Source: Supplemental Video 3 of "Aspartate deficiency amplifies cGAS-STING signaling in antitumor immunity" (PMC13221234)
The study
The authors use aminooxyacetic acid (AOA), an aminotransferase inhibitor, and gene knockdowns to lower aspartate in cultured human and mouse cells, then test what this does to mitochondrial DNA (mtDNA) and to innate immune signaling through the cytosolic DNA sensor cGAS.

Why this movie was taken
It belongs to a live imaging set on mtDNA and mitochondrial structure, linked to 2D structured illumination microscopy. The printed label is ABT-737+S63845, two drugs that inhibit pro-survival BCL-2 family proteins (BCL-2/BCL-XL and MCL-1) and are used to trigger apoptosis; it is probably the apoptosis comparison for AOA. Cell line and dyes are not stated in the available text; red is probably a mitochondrial label and green probably DNA. One panel. Printed clock 0 to 870 s, 30 frames, so about 30 s apart. Scale bar 1 µm.

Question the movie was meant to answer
Under these drugs, do mitochondrial shape and the position of the DNA signal relative to mitochondria change over time, and if so how?

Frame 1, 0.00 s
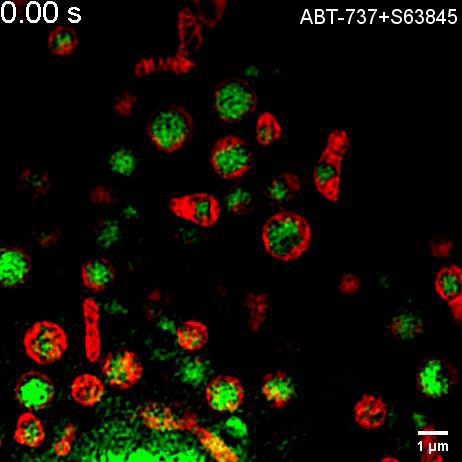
The system is the mitochondrial population beside the nucleus of one cultured cell, read here as mitochondria (probable mitochondrial label) and DNA (probable DNA dye). Mitochondria normally form thin, dynamic tubules with folded cristae, and their mtDNA sits in compact nucleoids, mostly 100 to 300 nm across (PMC10082775), in the matrix, hidden from cytosolic cGAS. BCL-2, BCL-XL and MCL-1 restrain BAX and BAK; blocking them with ABT-737 and S63845 lets BAX/BAK perforate the outer membrane. In other cells, when caspases are also inhibited, the pores widen, inner membrane pushes out and mtDNA escapes (PMC6120664). The movie asks whether DNA leaves its mitochondria.

The response appears well advanced at clock zero, which therefore need not be the time of drug addition. Most mitochondria are separate spheres, many 1 to 1.6 µm across; the untreated cell filmed in the same set keeps tubules up to about 10 µm long, so fragmentation and rounding probably belong to the treatment. Only a few stay elongated, including a 2 µm rod with little DNA signal and one with ladder-like bands, probably surviving cristae. In many spheres the mitochondrial label forms a rim around a broad DNA-filled interior. That breadth alone is not damage: the untreated cell also has DNA patches 1 to 2 µm long, and even one 1.3 µm rimmed sphere full of DNA, so nucleoids may be clustered beforehand or spread out by the dye. Several DNA bodies have little or no rim: these could be released DNA, mitochondria that lost label, or organelles cut off-centre. A single frame cannot establish release. The large DNA mass at the lower edge is probably the nucleus.

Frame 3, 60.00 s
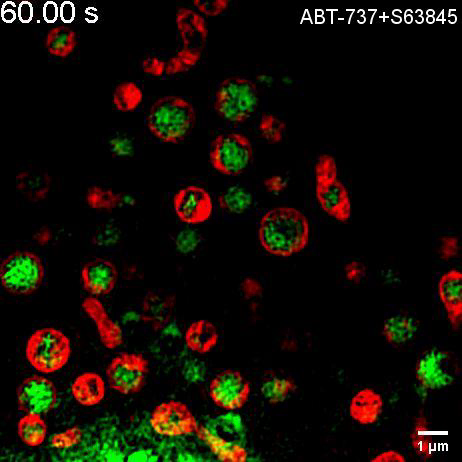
The mitochondria are still changing shape within a minute, but the swollen spheres look like a fairly stable end state. The largest stays about 1.6 µm wide, and most large spheres keep DNA signal inside their rims, so I see no clear release. The teardrop mitochondrion becomes a rim about 1.2 µm across around a small DNA-containing lumen, probably by retracting its tapered end, though turning end-on could look similar. The DNA-poor rod tilts and widens toward one end, from about 0.6 to 0.8 µm, and shortens only slightly, from 2.2 to just under 2 µm, suggesting local swelling or loss of stiffness. The banded mitochondrion keeps cross-bands along its arm, though they are less regular, so its cristae have not vanished; a narrow gap now lies near its tip, either constriction or tilt out of the section.

Rimless DNA bodies fade, and one appears below the former teardrop, within 30 to 60 s. Organelles drifting through focus explain this more simply than release. The sphere formerly cut off at the field's edge now shows a complete thin rim around its DNA.

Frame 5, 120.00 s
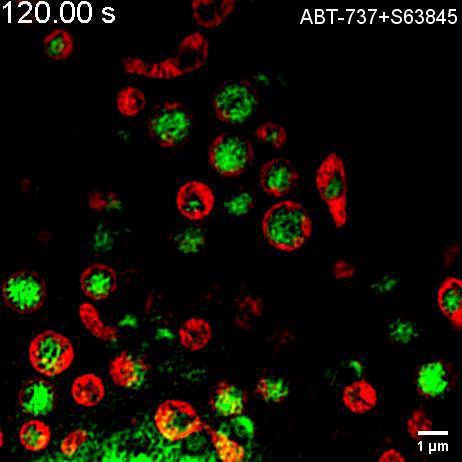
Most swollen mitochondria keep their DNA inside while moving and bending, and the largest stays about 1.6 µm wide. Just above it, a fragment becomes a complete 1.2 µm rim around DNA within 60 s; drift into the optical section explains this better than swelling. The bright DNA body near the cell's outer side has had a faint, partial mitochondrial rim since the start, so at least some nearly rimless bodies are mitochondria. Its DNA was notched on one side up to 60 s and now fills the whole disc, probably because the body rolled and carried a DNA-free pocket out of the section. The untreated cell has a similar rimmed sphere with DNA on one side, so such a pocket need not be damage.

The banded mitochondrion shows its regular ladder again along one arm, beside a bulb with a cleared lumen, and its tip gap has closed, so the gap was probably tilt. The two-lobed mitochondrion becomes a spindle without dividing.

The best candidates for DNA displacement are two spheres near the nucleus. DNA formerly enclosed by mitochondrial label now lies to one side, partly beyond it. Herniation could produce this, but so could an oblique cut through a rolling sphere; release remains unproven.

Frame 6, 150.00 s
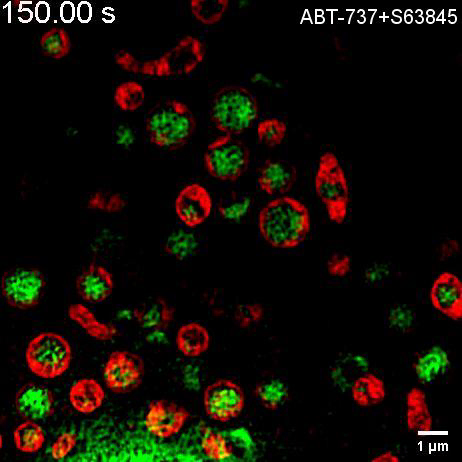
The two best candidates for DNA displacement now argue against release. Within 30 s, both of these spheres near the nucleus show a nearly complete mitochondrial rim with DNA inside, so they probably rolled or moved through the optical section; persistent herniation would not be expected to reverse so quickly. I therefore withdraw them as herniation candidates. The largest mitochondrion remains about 1.6 µm wide with its DNA enclosed, again suggesting that swelling has largely plateaued.

The bright DNA body near the cell's outer side becomes less solid and its faint rim is patchier, which could mean its DNA is loosening or simply that a different level is in focus. Beside a compact mitochondrion, a DNA crescent now forms more of a hollow shell, about 1.2 µm across with almost no mitochondrial label. It could be a mitochondrion that lost label or another dye-containing vesicle. At the nucleus, the narrow bridge between two mitochondrial bodies is no longer visible; either separation or tilt is possible.

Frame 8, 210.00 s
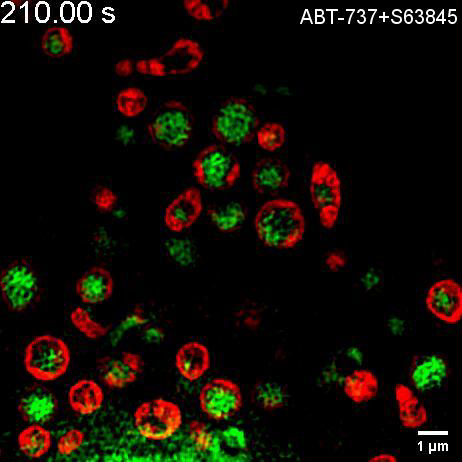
The clearest new candidate for DNA outside a mitochondrial rim lies between the nucleus and the swollen spheres. Separate DNA patches there at 150 s are replaced by a curved strand at 180 s, still about 1.4 µm long at 210 s, with mitochondrial label mainly at one end. DNA could be spilling from a collapsed mitochondrion, but a flattened or obliquely cut organelle could look the same. Next to it, a sphere's nearly complete rim becomes patchy and stays so, consistent with membrane disruption or movement out of the section.

Beside the nucleus, a lumpy mitochondrion becomes a 1.5 µm ring with a partly cleared lumen, through swelling or a more central cut. Most large spheres still enclose DNA. The bright outer body looks rounder and fuller again with a faint rim, so its earlier loosening was probably a focus effect. The hollow DNA shell is now two patches, arguing against a stable vesicle held in this plane. The banded mitochondrion's tip gap returns after a connected view at 180 s; constriction and tilt both remain possible.

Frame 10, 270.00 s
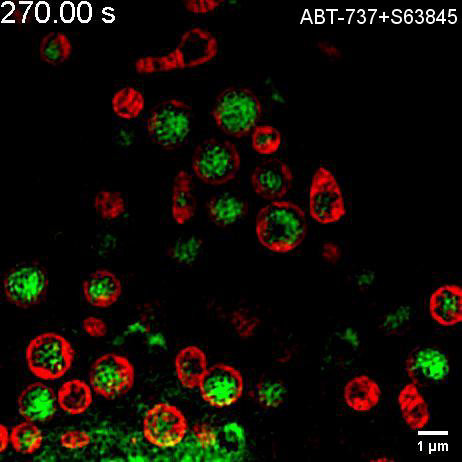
Swollen mitochondria are still holding their DNA. The patchy sphere between the nucleus and the curved DNA strand stays lopsided at 240 s, then shows a complete rim about 1.5 µm across around DNA at 270 s. My suggestion of membrane disruption there is now unlikely; it probably rolled or drifted into the section.

The strand remains the best release candidate, but it breaks into patches by 240 s, and the faint mitochondrial label at its end weakens. DNA could be dispersing from a collapsed mitochondrion, or an organelle could be leaving focus.

The spindle-shaped mitochondrion beside the largest sphere shortens from about 2.2 to 1.9 µm and broadens into a teardrop, consistent with continued rounding. The DNA-poor rod nearer the nucleus also looks shorter, about 1.4 to 0.9 µm, but keeps a width of 0.6 to 0.7 µm; rounding should have widened it, so it is more likely tilting out of the section. The banded mitochondrion's tip reconnects at 240 s through a clear ladder of probable cristae, favouring tilt over fission; by 270 s its bulb is rounder. Near the nucleus, two mitochondria come into contact and stay touching, with no visible merging of their lumens.

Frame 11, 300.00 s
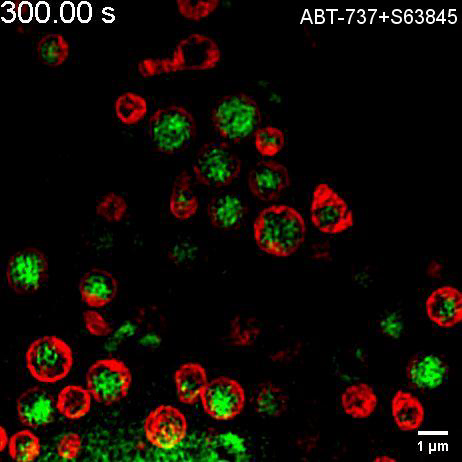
Rounding continues in the spindle beside the largest sphere, which probably no longer holds a tubular shape as its matrix swells. Now a teardrop, it shortens from about 1.9 to 1.8 µm and broadens from 1.2 to 1.3 µm, with a little DNA visible in its lumen. A rod among the swollen spheres becomes a bulb with a narrow tail, although tilt could contribute. The DNA-poor rod nearer the nucleus is now only a small oval about 1.1 by 0.7 µm, still no wider than before, so tilt explains its shortening better than rounding.

Some swollen mitochondria are divided inside: in two spheres near the curved DNA strand, mitochondrial label forms a thick cap at one pole while DNA fills the rest of the lumen. The caps could be collapsed cristae pushed aside by the expanding matrix, or a rim cut obliquely.

The strand's DNA rearranges into a two-part streak and a separate patch, still without an enclosing rim. Its persistence here makes simple loss of focus less likely and keeps release plausible, but a mitochondrion that lost label still fits. The touching pair near the nucleus remain separate.

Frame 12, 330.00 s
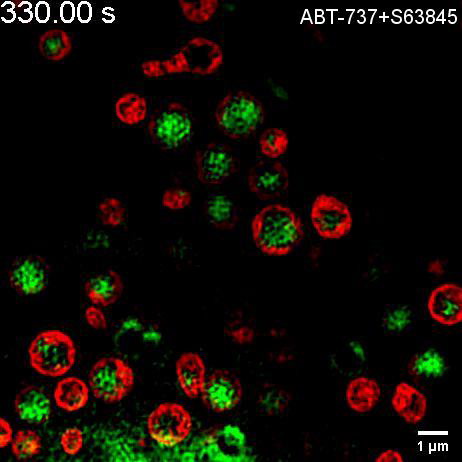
The best release candidate now looks less like a loose DNA strand. Its two bright DNA patches are joined by a fine arc that partly outlines a dark space about 1.5 µm across, with almost no mitochondrial label. DNA may therefore lie along the surface of a rounded compartment, perhaps a mitochondrion that lost label or a vesicle that takes up dye. The shell near the cell's outer side shows a similar crescent and thin arc again, so I also soften my earlier argument against a vesicle there. Spilled DNA draped around an unlabelled organelle remains possible.

The teardrop that began as the two-lobed mitochondrion loses its pointed end and becomes an oval about 1.6 by 1.3 µm with sparse DNA inside, nearly completing its rounding. The two capped spheres keep mitochondrial label on one side although its outline and angle shift; this favours real internal asymmetry, probably displaced cristae, over a chance oblique cut. Most other large spheres still enclose their DNA.

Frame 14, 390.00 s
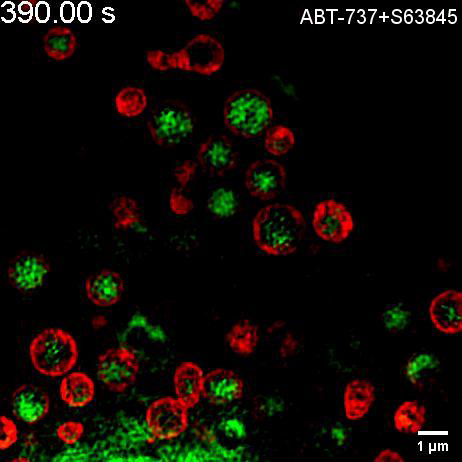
Most swollen mitochondria still retain DNA, but the large bright-rimmed sphere beside the nucleus is losing its DNA signal: from 300 to 390 s it falls by about half to a few thin strands, while the rim stays closed and the sphere stays about 1.5 to 1.6 µm wide. DNA-rich neighbours dim much less, so fading of the dye alone does not explain it. Escape through a pore outside this section, breakdown, or movement of DNA to another depth could.

The release candidate increasingly resembles DNA lining a rounded compartment. Its patches and arc persist, and at 360 s a fainter far side nearly closes a DNA outline around the dark space before weakening again. That coherence argues against freely dispersing mtDNA, but the compartment is unidentified.

My preference for stable displaced cristae was too strong: the upper capped sphere now has a nearly even rim around its DNA, and the lower one's cap has given way to a speckled rim, so rolling or section level probably contributed.

In the largest sphere, DNA thins to sparse specks while the width stays about 1.6-1.7 µm, through dispersal or a different section level. The bright outer DNA body becomes a crescent beside faint mitochondrial label, a new but unproven displacement candidate. Beside the nucleus, the oval mitochondrion now also touches the larger ring; label still separates their lumens, so this shows contact, not fusion.

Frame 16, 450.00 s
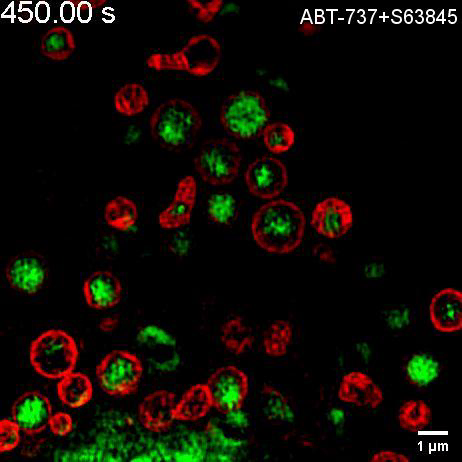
Two apparent losses of DNA reverse, and one does not. The bright outer body's DNA refills from a crescent to a disc by 420 s, with only a faint rim at 450 s, so I withdraw it as a displacement candidate. In the largest sphere, still about 1.7 µm wide, sparse DNA specks give way to a central cluster, leaving a nearly DNA-free zone beneath the rim. This argues against lasting dispersal and suggests that DNA is drawing away from the inner membrane. The large sphere beside the nucleus, however, keeps losing signal behind a closed rim: by 420-450 s only about a quarter of its starting DNA signal remains, against roughly three quarters or more in its bright neighbour.

At the main release candidate, DNA gathers into a thick cap and thinner arc around a dark oval space, again without clear mitochondrial label. This favours DNA, or dye, lining a compartment over free spillage, but does not identify the compartment.

Among the spheres, two mitochondrial pieces become one bent rod, about 1.8 to 2 µm long, probably as one organelle tilts into the section. Its small DNA spot resembles a compact nucleoid, suggesting that swelling is uneven across the population. Beside the nucleus, three mitochondria shift but stay touching with separate lumens, perhaps tethered.

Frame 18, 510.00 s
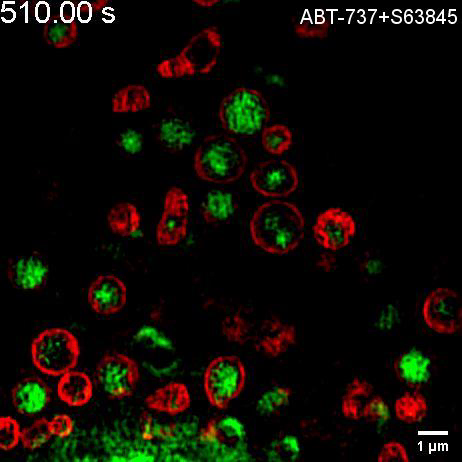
The swollen mitochondria mostly keep their DNA, and one shows how a "rimless" body can arise. A large sphere near the banded mitochondrion has a rim around DNA at 480 s, but only a smaller DNA patch at 510 s; a section nearer its pole explains this better than rapid membrane loss.

The release candidate thins, then resolves into two facing DNA arcs around a dark oval space. A similar thick DNA crescent has curved around a dark hollow at the nuclear edge since the first frame, and by 510 s a little mitochondrial label appears in that hollow. There at least, a crescent may be part of the nucleus pressed around another organelle. The repeated form argues against random spillage and leaves dye-lined vesicles, label-poor mitochondria or nuclear folds.

The banded mitochondrion's round bulb becomes angular, with a broken rim at 480 s that is partly restored by 510 s. Its membrane may be slack or deforming; rupture is not established. The bent rod straightens at about 1.9 to 2 µm and keeps its DNA spot, supporting a single, less swollen organelle.

Near the nucleus, the oval separates from its DNA-filled neighbour by 510 s, weakening my suggestion of a stable tether.

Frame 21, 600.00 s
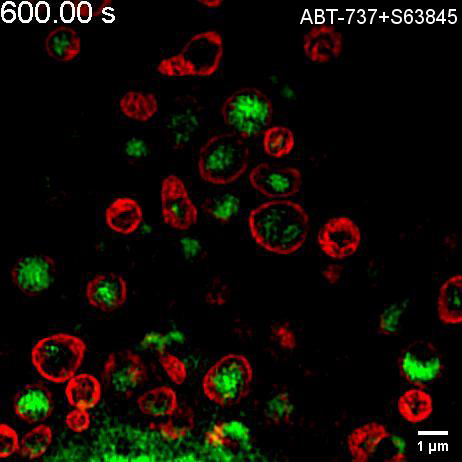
The swollen mitochondria mostly retain DNA, while their membranes remain deformable. Beside the nucleus, the large sphere, now holding only DNA specks, is drawn into a teardrop against its smaller neighbour at 570 s, then partly rounds up while still touching it. Their lumens stay divided by mitochondrial label, so a brief pull at a contact fits better than fusion. Near the cell's outer side another mitochondrion is stretched into a tailed spindle about 2.2 µm long at 570 s; by 600 s a mitochondrion there borders a dark hollow with a DNA crescent on its other side.

The release candidate loses its lower arc by 540 s and becomes two joined DNA patches. A small mitochondrial body appears and elongates just beneath them, and some label overlaps the DNA by 600 s. This weakens my case for a stable dye-lined compartment: a collapsed or obliquely cut mitochondrion, or DNA lying against a neighbour, is possible again.

The bright outer body's DNA becomes a cup within a faint rim. It was notched at 0-60 s and crescent-shaped at 390 s too, with the opening facing a different way each time, so a DNA-free pocket inside a rolling body fits better than escape. The banded mitochondrion's bulb regains a smooth, continuous rim, arguing against lasting rupture. The largest sphere broadens to an oval about 2 µm long, through deformation or further swelling.

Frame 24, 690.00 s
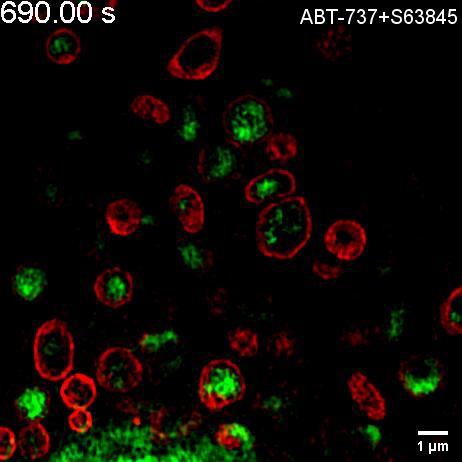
The banded mitochondrion has nearly finished rounding: its ladder-filled arm, still distinct at 630 s, merges with the cleared bulb by 660 s, leaving one DNA-poor teardrop about 2.1 µm long. Its matrix probably expanded into the arm and pushed the remaining cristae aside, although a tilt could hide them.

Other swollen mitochondria mainly deform. The large sphere beside the nucleus stretches into an upright oval about 2 µm long while touching its small neighbour; its rim is closed, yet only sparse DNA specks remain inside. The largest sphere becomes angular where it presses against the oval above and keeps clear DNA clusters. Their membranes bend without evident rupture.

The outer body's DNA stays cup-shaped within a faint rim for the whole 90 s, supporting real asymmetry inside the organelle. At the release candidate, the small mitochondrial body beneath disappears from view while the two DNA patches persist with label at one end. The overlap at 600 s was therefore probably just a neighbour, and release remains unproven. At the nuclear edge, the old DNA crescent now cups a mitochondrial body, showing that a DNA crescent here can simply wrap around an organelle.

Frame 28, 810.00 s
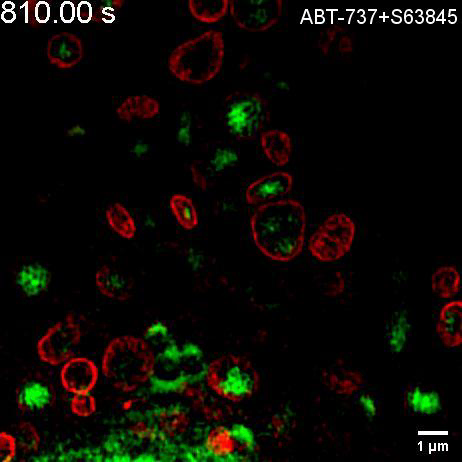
The release candidate opens into a connected DNA scaffold around several dark, rounded spaces. Its two patches separate with faint arcs by 720 s, the outlines fill in by 750-780 s, and by 810 s bright walls span about 2 µm between two swollen mitochondria beside the nucleus, with almost no mitochondrial label. This weakens my reading at 690 s of a simple patch with mitochondrial label at one end. The DNA signal there roughly quadruples between 690 and 810 s, which suggests a structure entering the section rather than DNA spilled from one neighbour. Dye-lined vesicles, a nuclear fold or DNA spread over unlabelled organelles all fit; nothing shows where this DNA came from.

The adjoining sphere loses the facing part of its rim at 720-750 s but is nearly complete again by 780 s and now about 1.7 µm wide, through swelling or a more central cut. Short inward spurs at 810 s may be cristae remnants. The nearly DNA-free large sphere farther along the nucleus behaves differently: its far end frays by 780 s and the rim stands open at 810 s, through rupture or tilt out of the section. The outer body's cup becomes a compact DNA mass with almost no rim by 720 s and stays so, through DNA contraction, rim loss or a different section level. The largest mitochondrion still encloses its DNA.

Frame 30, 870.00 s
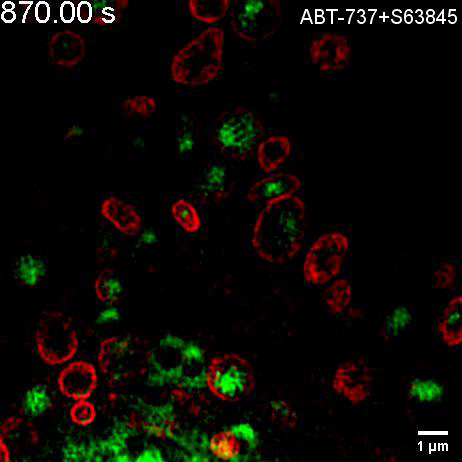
By the end, the system is a set of swollen mitochondria that still bend and shift, many keeping DNA inside. The largest stretches from about 2 to 2.3 µm long against the oval above it, its DNA still enclosed. The neighbouring partitioned mitochondrion loses most of its inner bands and gains a clearer lumen, through cristae being pushed aside or a different section level.

Two organelles are almost empty of DNA. The large sphere beside the nucleus stays open at its far end through 840-870 s, so this gap, unlike earlier ones, has not resealed; most of its DNA signal had gone while the rim was still closed. A smaller, distant sphere loses nearly all its DNA by 840 s behind an unbroken but dimmer rim, more likely a change of section level.

The sphere beside the DNA scaffold closes its rim at 840 s, then loses much of the facing side by 870 s. A smaller mitochondrion nearby shows a full rim around DNA, then a half rim with DNA at the open side, with a separate DNA crescent beside it from 840 s. Rolling or drift remains likely here, but DNA outside cannot be excluded.

The scaffold breaks up at 840 s and re-forms around two dark spaces, the larger about 1 µm across. The nuclear signal gains similar gaps, and its old edge crescent still cups a mitochondrion, keeping a nuclear-edge origin plausible. Across 870 s this movie shows rounding, swelling and deformation, but no proven mtDNA release.

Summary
When BCL-2, BCL-XL and MCL-1 are inhibited, BAX and BAK can permeabilise the outer mitochondrial membrane; in other cells with caspases blocked, the inner membrane then pushes out and mtDNA escapes (PMC6120664). Here (dye identities inferred), most mitochondria are already separate spheres at 0 s, whereas the untreated companion movie keeps tubules up to about 10 µm long, so fragmentation probably belongs to the treatment but its onset is missed.

Remaining elongated mitochondria round up: the two-lobed one, 2.4 µm long at 0 s, is a 1.6 µm oval by 330 s, and the banded one is a teardrop by 660 s, when its probable cristae are largely lost from view. The DNA-poor rod shortens without widening and leaves the section. The largest sphere stays near 1.6 µm until about 240 s, then enlarges to about 2.0 by 1.8 µm at 600 s and 2.3 by 1.7 µm at 870 s. My early "plateau" was therefore premature; slow swelling, deformation or a changed section level could contribute. Most rim gaps closed again, favouring rolling or drift, but one in the large sphere beside the nucleus stays open from 810 s. A DNA scaffold with dark spaces forms near the nucleus at 750-810 s, and its origin is unknown.

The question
Partly. Shape clearly changes: 0, 330, 600 and 870 s show rounding, clearing and deformation. DNA position also changes. In the largest sphere, DNA fills much of the lumen at 330 s but leaves a nearly empty zone beneath the rim from 450 s. I gave too little weight to loss of DNA signal. Overall DNA signal falls to just over half by 870 s, and by 420 s it fades as much as in the untreated movie, so most of that early loss is probably bleaching. The large sphere beside the nucleus loses far more: about a quarter of its signal is left at 420 s, with its rim closed and a bright neighbour at three quarters. It is nearly empty at 840-870 s. Release outside this plane, DNA breakdown or movement to another depth could explain this; no frame shows DNA crossing a membrane. Broad DNA patches and a rimmed sphere with one-sided DNA also occur untreated, so these forms alone do not mark damage. The movie lacks drug onset and depth.

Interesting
First, DNA-rich mitochondria tend to have faint rims and DNA-poor ones bright rims (rank correlation about -0.6 at 0 s and -0.8 at 600 s). This could reflect membrane potential, unequal mtDNA content, section level or interaction between dyes. The pattern is fairly clear, its cause is not. Single-dye controls and potential-independent markers such as TOM20, with TFAM for nucleoids, would test it.

Second, DNA draws away from the rim in some swelling mitochondria. The outer body instead seems to hold a DNA-free pocket throughout, seen at 0-60, 390 and 600-690 s facing different ways as it probably rolls. Nucleoids may detach from the inner membrane and cluster. Moderate confidence; 3D imaging with labelled TFAM and an inner-membrane protein could distinguish clustering from sectioning.

Third, DNA signal curves around dark, rounded spaces near the nucleus (330-510, 810 and 870 s), near the outer side, and at the nuclear edge from 0 s; the last comes to cup a mitochondrion by 690 s. This could be nuclear-edge deformation, dye-lined vesicles or DNA around organelles. The pattern is visible; its identity is very uncertain. Lamin, ER and lysosome markers, mtDNA FISH and a DNase control would help.

